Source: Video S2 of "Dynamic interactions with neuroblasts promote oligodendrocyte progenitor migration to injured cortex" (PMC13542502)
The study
The authors make a small freeze injury in the neocortex of newborn mice and study how oligodendrocyte progenitor cells (OPCs) born in the ventricular-subventricular zone, and young migrating neurons (neuroblasts, NB) from the same zone, behave in the injured tissue, using live brain slices and three-dimensional culture.

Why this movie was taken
To follow OPCs and neuroblasts together in living tissue. It shows 200 µm coronal slices of neocortex from P3 Olig2-CreER;R26R-tdTomato;Dcx-EGFP mice injured at P2. Magenta is tdTomato, marking Olig2-lineage cells (OPCs); green is EGFP from the Dcx reporter, marking neuroblasts. There are two panels, labelled in the frames: left, an OPC in contact with neuroblasts; right, an OPC without contact. A coloured dot marks the tracked OPC in each (cyan left, yellow right). Confocal images were taken every 12 min; the printed clock runs from 0 to 480 min. Scale bars 10 µm. The direction of the lesion is not marked in the frames.

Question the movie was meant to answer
How does each tracked OPC move over time, and does its movement differ with and without neuroblast contact?

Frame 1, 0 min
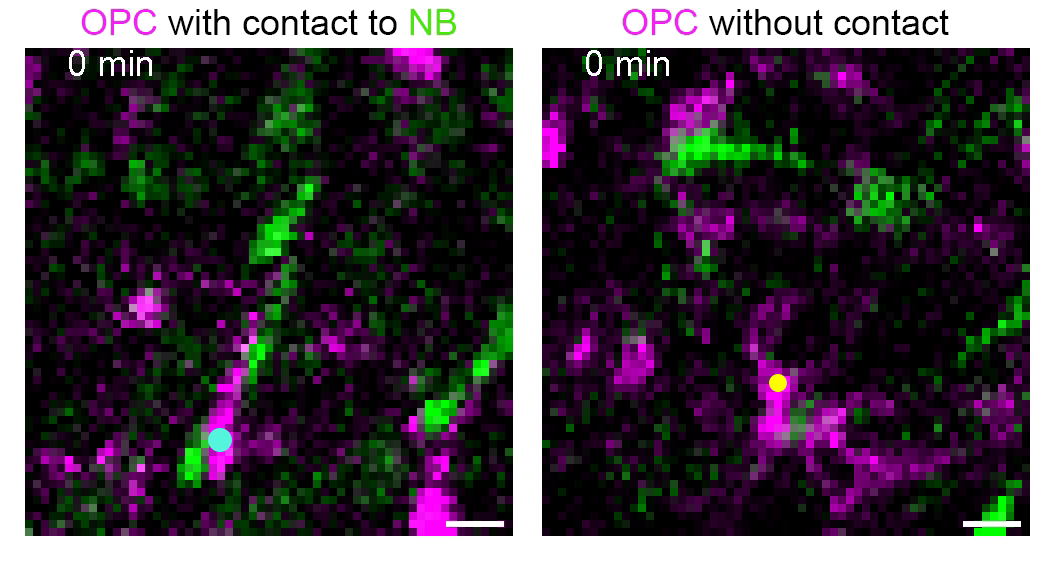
One day after a freeze injury, the newborn neocortex holds two kinds of young cell in the same tissue: OPCs, marked by Olig2-lineage tdTomato, and neuroblasts, marked by Dcx-EGFP. Both arise in the ventricular-subventricular zone, although tdTomato alone cannot separate newly arrived OPCs from local ones. In other work, neuroblasts migrate by extending a leading process and then pulling the nucleus forward in steps, often travelling along one another or along radial glia or vessels. OPCs extend and retract processes as they explore; developing OPCs have been seen migrating along vessels, while other work places most neonatal OPC migration on radial glial fibres [PMC13058462]. Both can be drawn toward damaged tissue. The movie asks whether touching a neuroblast changes how an OPC moves.

The tracked OPC in the contact panel is slender and nearly unipolar, drawn out over roughly 25 µm. Its process lies along an EGFP-positive neuroblast fibre, another EGFP-positive profile abuts its soma, and a further neuroblast lies ahead on the same line. This shared axis suggests that the cells are aligned on each other, or on an unlabelled scaffold.

The OPC labelled as without contact has a broader body and processes pointing in several directions, though some may belong to a tdTomato-positive neighbour. Faint EGFP beside it is too weak to show a neuroblast touching it. One frame shows shape, not motion, so whether either cell is migrating is still open.

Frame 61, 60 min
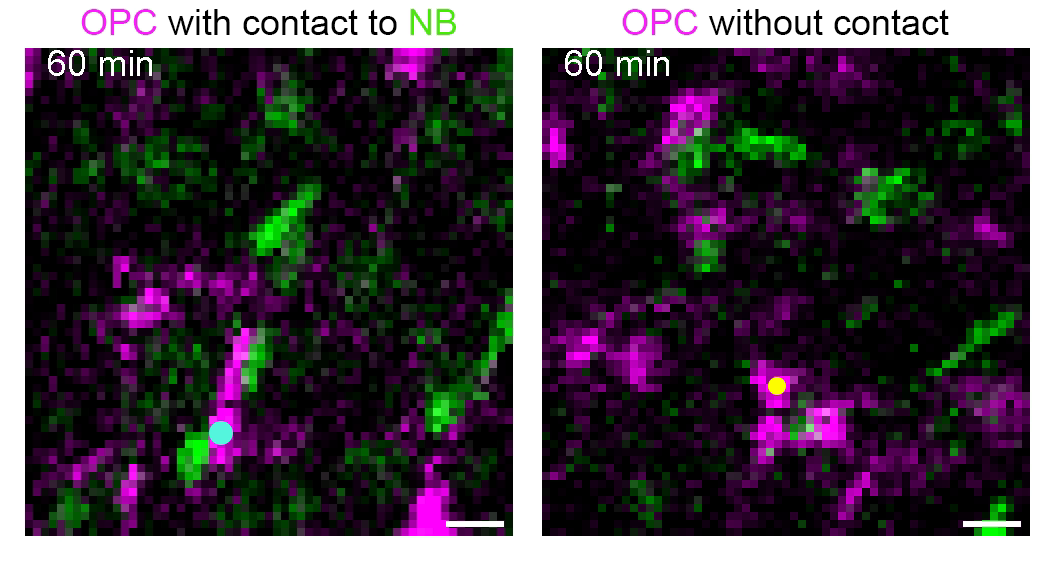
Neither OPC soma has migrated appreciably in the first hour. The contacting OPC has shifted by only about 1 µm, but its contacts are being remodelled. The thin EGFP-positive fibre that ran ahead of it breaks up over the first half hour, leaving a short EGFP-positive segment pressed along the front of the OPC process. The neuroblast may have withdrawn that fibre, although it could also have slipped out of focus. The OPC keeps its single, straight process beside the segment, and the process front becomes more sharply defined. The other neuroblast profile stays against its soma. The pair therefore stays adherent or closely apposed, and the OPC is polarised but not yet translocating.

The OPC without contact also stays in place. Its curved upper process fades by 48–60 min, and the branches near its tdTomato-positive neighbour become patchier, probably through exploratory retraction. So far the two OPCs differ in shape and polarity, not clearly in speed.

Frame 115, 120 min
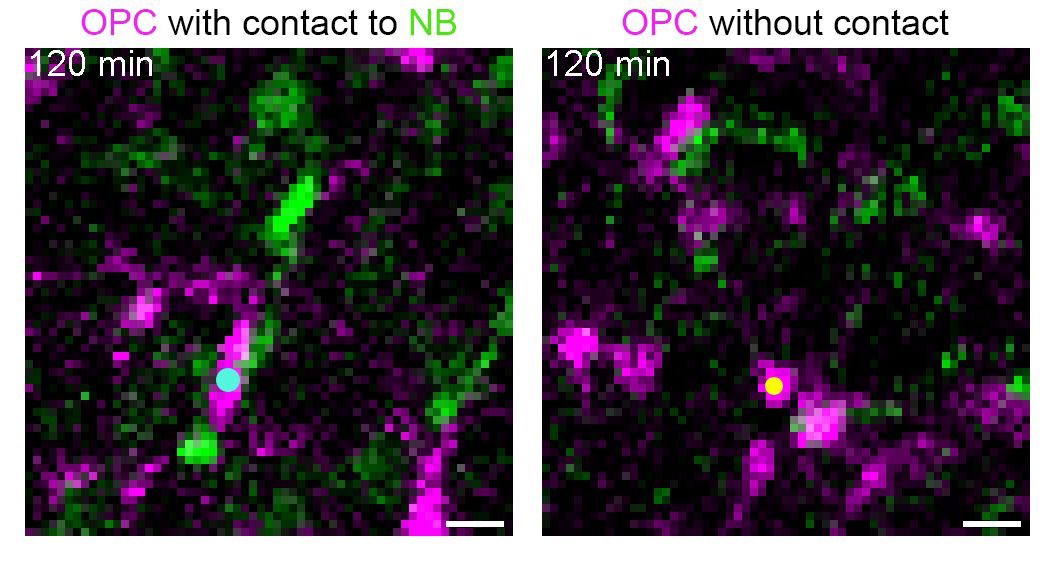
The contacting OPC has begun to migrate, by pulling its cell body forward into the process it already had. Its tracked soma barely moves until 72 min, then advances about 2–3 µm every 12 min, covering roughly 9 µm over the hour. The rear edge follows while the bright front of the process hardly advances, so the main cell body and process shorten from about 24 to 18 µm. This suggests an anchored front with rear contraction and nuclear translocation, probably actomyosin-driven.

A very faint tdTomato-positive strand appears from about 96 min farther along the same line, beside and beyond the neuroblast ahead. It may be the thin outer part of the OPC's own leading process, though the gap between them is too dim to be sure. That neuroblast itself advances about 2–3 µm.

The EGFP-positive segment stays against the OPC's front, whereas the neuroblast profile behind hardly moves and rounds up as the OPC draws away from it by 108 min. The OPC therefore keeps one contact and loosens another. The front contact may provide traction, but this remains a guess.

The OPC without contact shifts by less than 1 µm. It now appears compact as a tdTomato-positive profile below it separates, so part of its earlier breadth probably belonged to neighbours. The two OPCs now differ clearly in movement.

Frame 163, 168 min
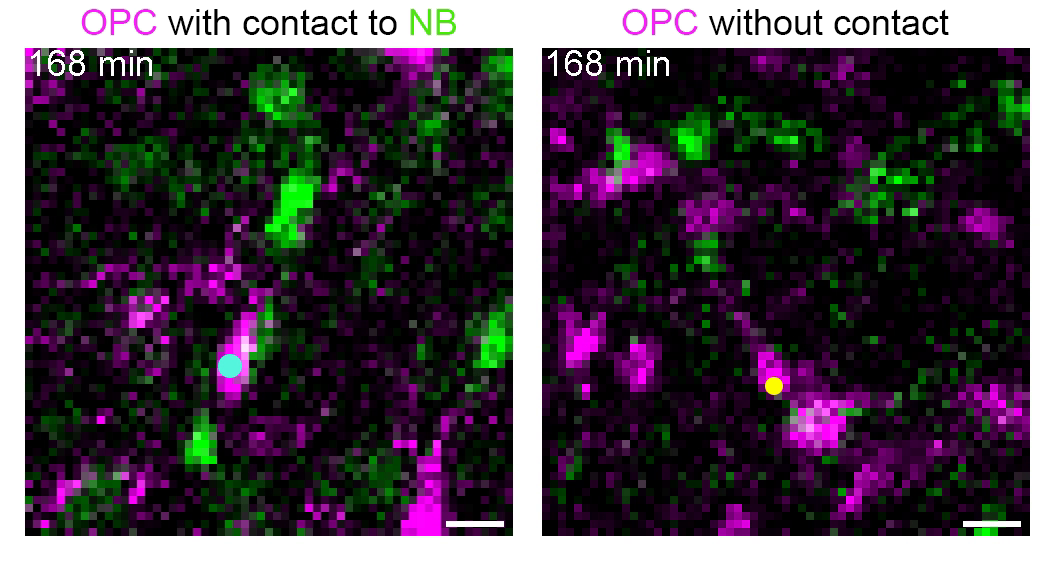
The contacting OPC slows and finishes drawing up its rear. Its tracked soma advances only about 2–3 µm in 48 min, roughly what it covered every 12 min before. Its trailing end comes forward by about 5 µm while the bright front, still flanked by the EGFP-positive segment, barely moves. The cell body is now shorter and stouter, with a clear gap behind it to the neuroblast profile it left. The faint tdTomato-positive strand persists along the flank of the neuroblast ahead, so a thin leading process may already reach there. This fits the pause of a saltatory cycle.

The OPC without contact still does not translocate, but by 168 min it shows a faint, thin process directed away from its tdTomato-positive neighbour, so it can still polarise or explore. The tip ends close to a small EGFP-positive profile, so a brief, fine contact cannot be excluded.

An untracked tdTomato-positive cell in the same panel is more telling. Starting beside an EGFP-positive profile, it extends a process by 132 min, then swings its body along it, moving over 10 µm. By 168 min it has left that profile and abuts another, a neuroblast that has itself migrated roughly 10 µm toward it. Contacts can therefore be exchanged during migration because both partners move.

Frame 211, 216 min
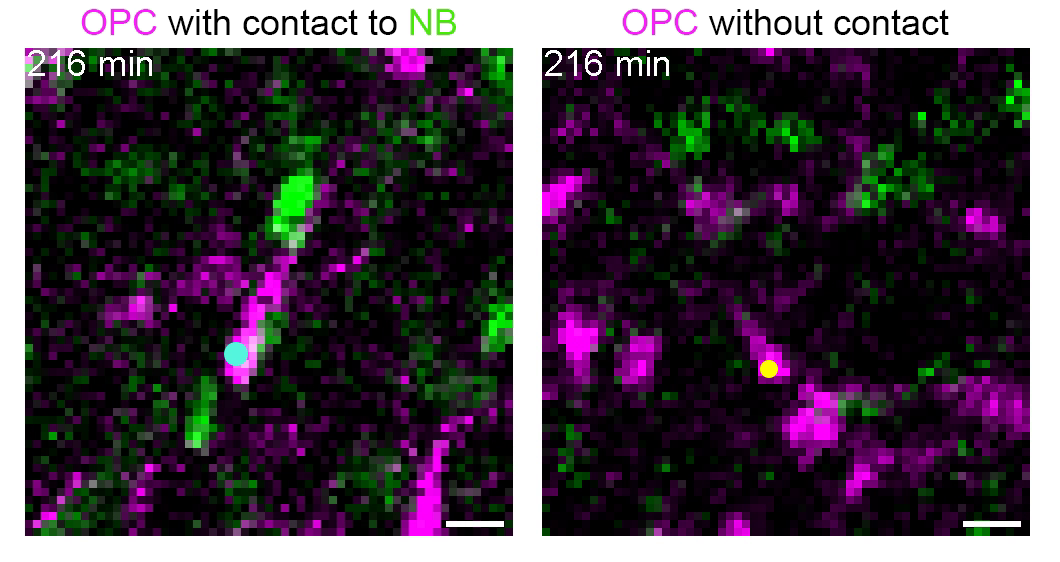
The contacting OPC begins a new migratory cycle, building up its leading process before its body follows. The bright part of the process lengthens from 180 min and gains roughly 10 µm, reaching the base of the neuroblast ahead by about 204 min, while the tracked soma creeps only about 2 µm. It now joins the faint tdTomato-positive strand on that neuroblast's flank, which also brightens. The thin strand was therefore most likely the OPC's own outer process, now filling and thickening, rather than a separate fibre. This supports the earlier reading of a saltatory pause. The EGFP-positive segment still flanks the OPC, so the process probably follows an adhesive path shared with the neuroblasts, although an unlabelled scaffold could guide it too. Behind, the rounded neuroblast elongates again and moves about 5 µm toward the OPC.

The OPC without contact now moves 2–3 µm toward its thin process, separating slightly from its tdTomato-positive neighbour. Its soma therefore matches the contacting OPC's over this interval; the difference lies in process growth.

The untracked OPC overlaps its new EGFP-positive partner at 180 min, and by 192 min the two have crossed and parted, the neuroblast heading across the OPC's path. The OPC travels over 10 µm by 216 min. Fast movement evidently does not require one lasting neuroblast contact.

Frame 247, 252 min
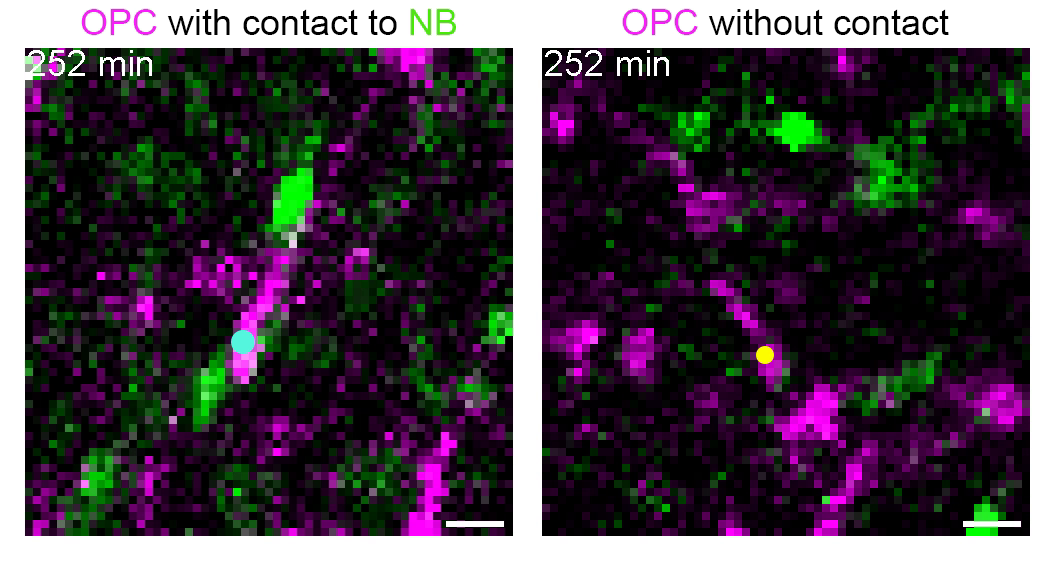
The OPC without contact is now consolidating a leading process of its own, so lasting neuroblast contact is not needed for this step. The thin process it had sent out becomes thicker and clearly defined, with a tip roughly 4 µm farther forward, while the soma creeps about 2 µm the same way. No distinct EGFP-positive fibre lines its path, although unlabelled support is possible. The difference in process growth noted at 216 min was therefore one of timing, at least in part.

The contacting OPC advances its soma a similar distance, mostly by 228 min, then nearly stops. Its process now runs as one continuous strand from the soma to the base of the neuroblast ahead and on, thin, along that cell's flank to about its far end. The neuroblast barely shifts, so it does not block the OPC; its surface, or a scaffold beside it, may serve as an anchor.

The neuroblast behind moves about 4–5 µm toward the OPC and by 252 min abuts its rear, so the broken contact is renewed by the neuroblast. Another EGFP-positive profile appears farther back, roughly in line. This suggests that both cell types use a shared route, with contacts made and lost as each moves.

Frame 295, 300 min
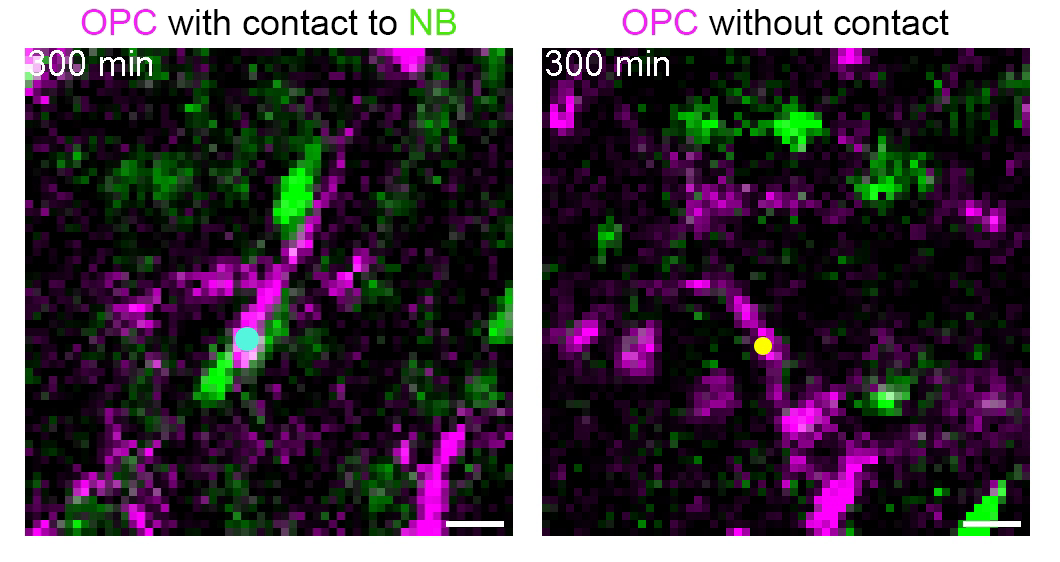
Both tracked OPCs now reshape their processes while their cell bodies nearly stall, so process remodelling is outpacing translocation with or without neuroblast contact. The contacting OPC's soma advances less than 1 µm. Its leading process keeps its place along the flank of the neuroblast ahead, reaching roughly that cell's far end. The part nearer the soma thickens and brightens while the thin outer part changes little, so the cell is strengthening an existing process more than growing a new one. The neighbour's surface, or a scaffold both cells use, probably holds it there.

The neuroblast behind stays against the OPC's rear. An EGFP-positive strand joins it from behind at 276 min and is gone by 288 min, leaving a compact cell. This could be a retracting trailing process or a second neuroblast passing.

The OPC without contact moves its soma only about 1 µm relative to the cells around it, while its process bends sharply and extends at least 5 µm sideways, suggesting re-steering. A thin tdTomato-positive strand now spans the gap to its neighbour, perhaps a trailing process. No neuroblast clearly touches it.

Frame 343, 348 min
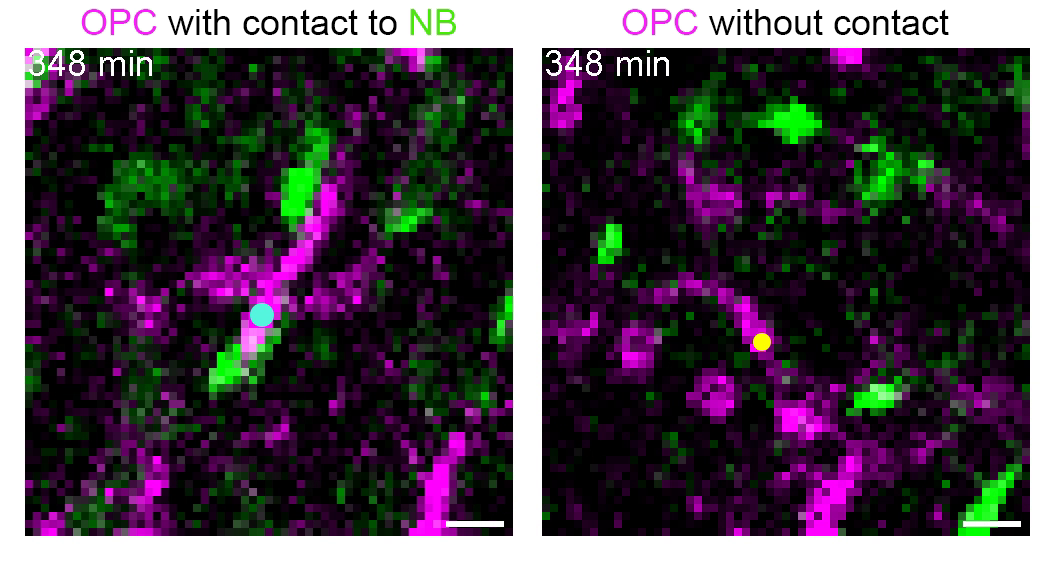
The contacting OPC resumes moving its cell body into the leading process it built earlier. Its tracked soma barely shifts until 324 min, then advances about 1 µm by 336 min and nearly 3 µm more by 348 min, about 5 µm in all. The process stays along the flank of the neuroblast ahead and becomes thicker and brighter there without clearly lengthening, as expected if cell contents are moving forward along an anchored process. This second sequence of process build-up then translocation supports the saltatory reading.

Both neuroblasts edge about 2 µm the same way, so the three cells now advance in line. The one behind stays against the OPC's rear, with tdTomato and EGFP overlapping more there. The cells may adhere or simply use the same route; the overlap cannot prove adhesion at this resolution.

The OPC without contact moves less than 1 µm. Its process becomes a clearer, longer arc curving back beyond the earlier bend, while the strand to its neighbour fades. It is still exploring and steering, but process growth has not yet been converted into soma movement.

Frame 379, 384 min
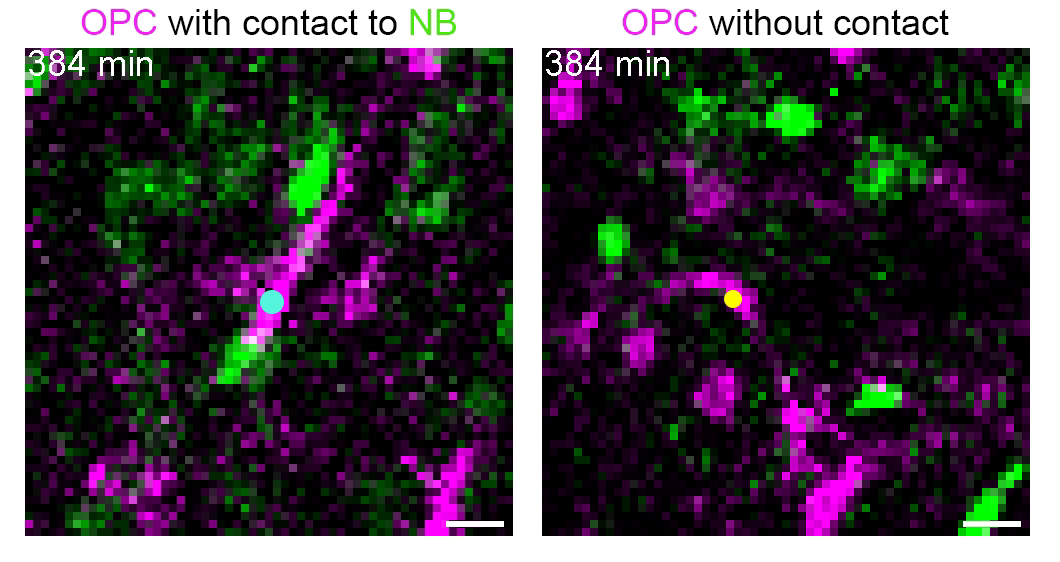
The OPC without contact now converts its exploratory growth into migration, pulling its cell body into the curved process it built earlier. Its tracked soma advances about 4 µm by 360 min, 3 µm by 372 min and 2 µm by 384 min. That is roughly 9 µm of slowing movement, similar to the contacting OPC's first surge. A thin tdTomato-positive strand trails toward its neighbour as it leaves, probably a trailing process. No neuroblast clearly touches it, so lasting neuroblast contact is not required for soma translocation. The soma turns only about 20° from its earlier creep, because it has so far moved up to the bend rather than around it.

The contacting OPC is slower here, pausing until 360 min and then moving about 3 µm along its established process. The process thins toward the tip beside the neuroblast ahead, which itself advances about 2 µm the same way. The neuroblast behind follows slightly and stays against the OPC's rear. So far the clearer contrast is timing and repetition, not the ability to move or to hold a heading: the contacting OPC moves early and in several steps, the other late and in one surge.

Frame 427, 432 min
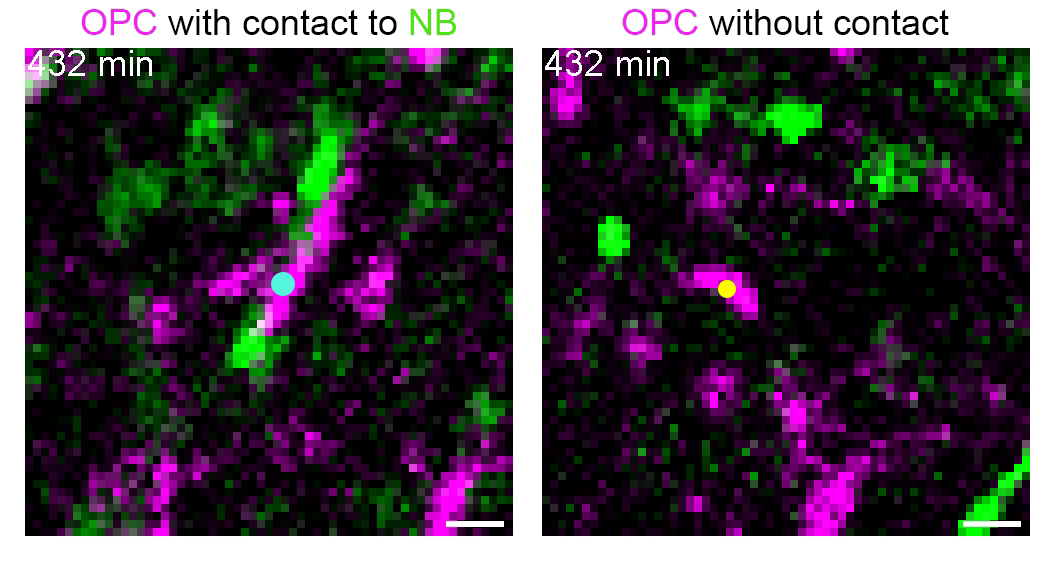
The contacting OPC and its two neuroblasts are advancing together along one line, while the OPC without contact stalls and draws in its process. The contacting OPC's soma moves about 3–4 µm, slowly until 420 min and then about 2 µm in the last 12 min. The neuroblasts ahead of and behind it move about 2–3 µm the same way, so the chain keeps its order and contacts. Adhesion between the cells or a shared scaffold could explain this. The leading process stays pressed along the front neuroblast and thickens there, while a very faint tdTomato-positive strand beyond it may be its extending tip. A tdTomato-positive profile beside the soma brightens, but may be a side branch or another cell.

The OPC without contact moves about 2 µm by 408 min, then almost stops. Its front shortens by roughly 5 µm and its trailing strand is lost, leaving a compact cell. Its total tdTomato signal hardly falls as it shortens, which favours contents drawn back into the body over a process lost from focus. Contact may therefore help sustain a polarised process, but one pair cannot prove that.

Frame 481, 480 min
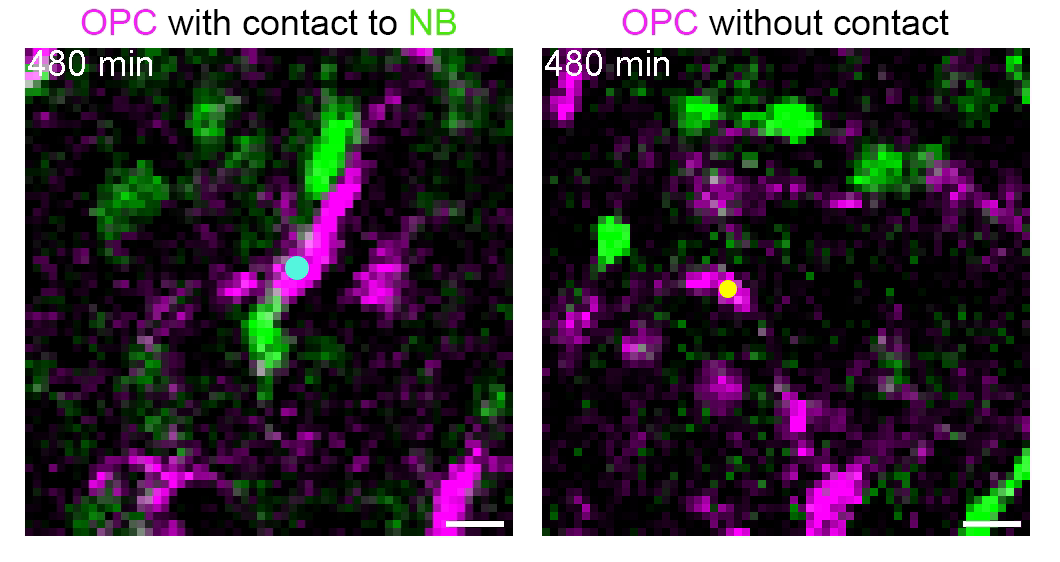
The contacting OPC completes another step of its saltatory migration, drawing its rear into the process held along the front neuroblast. Its tracked soma pauses until 444 min, then advances about 1.5 µm in each of the next two intervals and slows by 480 min, nearly 4 µm in all. The rear comes forward about 4–5 µm while the main process front hardly moves and thickens, again suggesting an anchored front with rear contraction. Both neuroblasts advance about 2–3 µm. The one behind stretches out and keeps its tip on the OPC's rear, so the chain holds.

The OPC without contact has no net movement and grows slightly shorter and dimmer while its neighbours keep their brightness, probably through further retraction.

Over eight hours, both OPCs could extend processes and translocate. The contacting cell kept its leading process and repeated its steps, whereas the other made one main surge, then drew its process in and stalled. Both changed heading by only about 15–20°, so the difference is in how long polarity and movement last, not in how straight the path is. Neuroblasts, or a scaffold they share, may sustain that persistence rather than enable motility, but one cell of each kind cannot establish this.

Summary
In the injured newborn cortex, both OPCs can move by building a process and then pulling the cell body into it. The contacting OPC surges about 9 µm from 72 to 120 min, then pauses. A faint strand, most likely its own thin leading process, appears along the front neuroblast from about 96 min, joins the OPC visibly by 204 min and thickens from the soma outward. Its soma resumes by 348 min and continues in small steps to 480 min, for a net 31 µm relative to the surrounding cells. Its contacts are dynamic: it leaves the rear neuroblast, which rejoins it by 252 min, and afterwards all three cells advance in line.

The OPC without contact barely moves until about 168 min. It consolidates a process by 252 min, bends it by 300 min, and moves about 9 µm between 348 and 384 min. It then draws the process in and stalls, for a net 14–15 µm. Adhesion to neuroblasts, or an unlabelled scaffold shared with them, may sustain the contacting cell's polarity; actomyosin probably pulls the soma forward.

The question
Partly answered. The contacting OPC travels about twice as far (31 versus 14–15 µm, or about 4 versus 2 µm/h, after allowing for slow tissue drift; 33 versus 18 µm as marked). It starts earlier and keeps its leading process (120, 216, 348, 480 min). The other OPC starts late, surges once and stalls (252, 384, 480 min), but that surge shows that lasting contact is not required for movement. Both paths are fairly direct, so distance, timing and sustained polarity separate the cells, not straightness. The cells also differ in shape from the start, so OPC type or maturity could explain the difference. A fine process of the "without contact" cell comes close to an EGFP-positive profile near 168 min. One cell of each kind cannot show that contact causes the difference, and without the lesion direction, movement toward injury cannot be judged.

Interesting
1. The contacting OPC alternates process build-up with soma advance (72–120, 180–216, 324–348 min), resembling saltatory neuroblast migration. In olfactory interneurons, process extension raises membrane tension, and the resulting calcium entry activates myosin II at the rear [PMC11790904]; OPCs may share this trigger. Stepping is fairly certain, the mechanism is not. Image calcium and myosin II at 1–2 min intervals, with and without blebbistatin.

2. The rear neuroblast loses the OPC, then catches up and follows (108–480 min), while the OPC's process lies along the front neuroblast as that cell advances too. Guidance could run both ways, or all could follow one scaffold. The reunion is clear, its cause is not. Label vessels and radial glia, ablate either partner, or block adhesion molecules such as N-cadherin.

3. An untracked tdTomato-positive cell in the "without contact" panel leaves one EGFP-positive profile, meets a neuroblast migrating across its path, and parts from it by 192 min (132–216 min), moving over 10 µm in some intervals. Brief contacts might redirect or release OPCs, or the two may simply cross at different depths. I am moderately sure of the sequence. Faster three-dimensional imaging of many encounters, compared with randomised contact times, would test this.

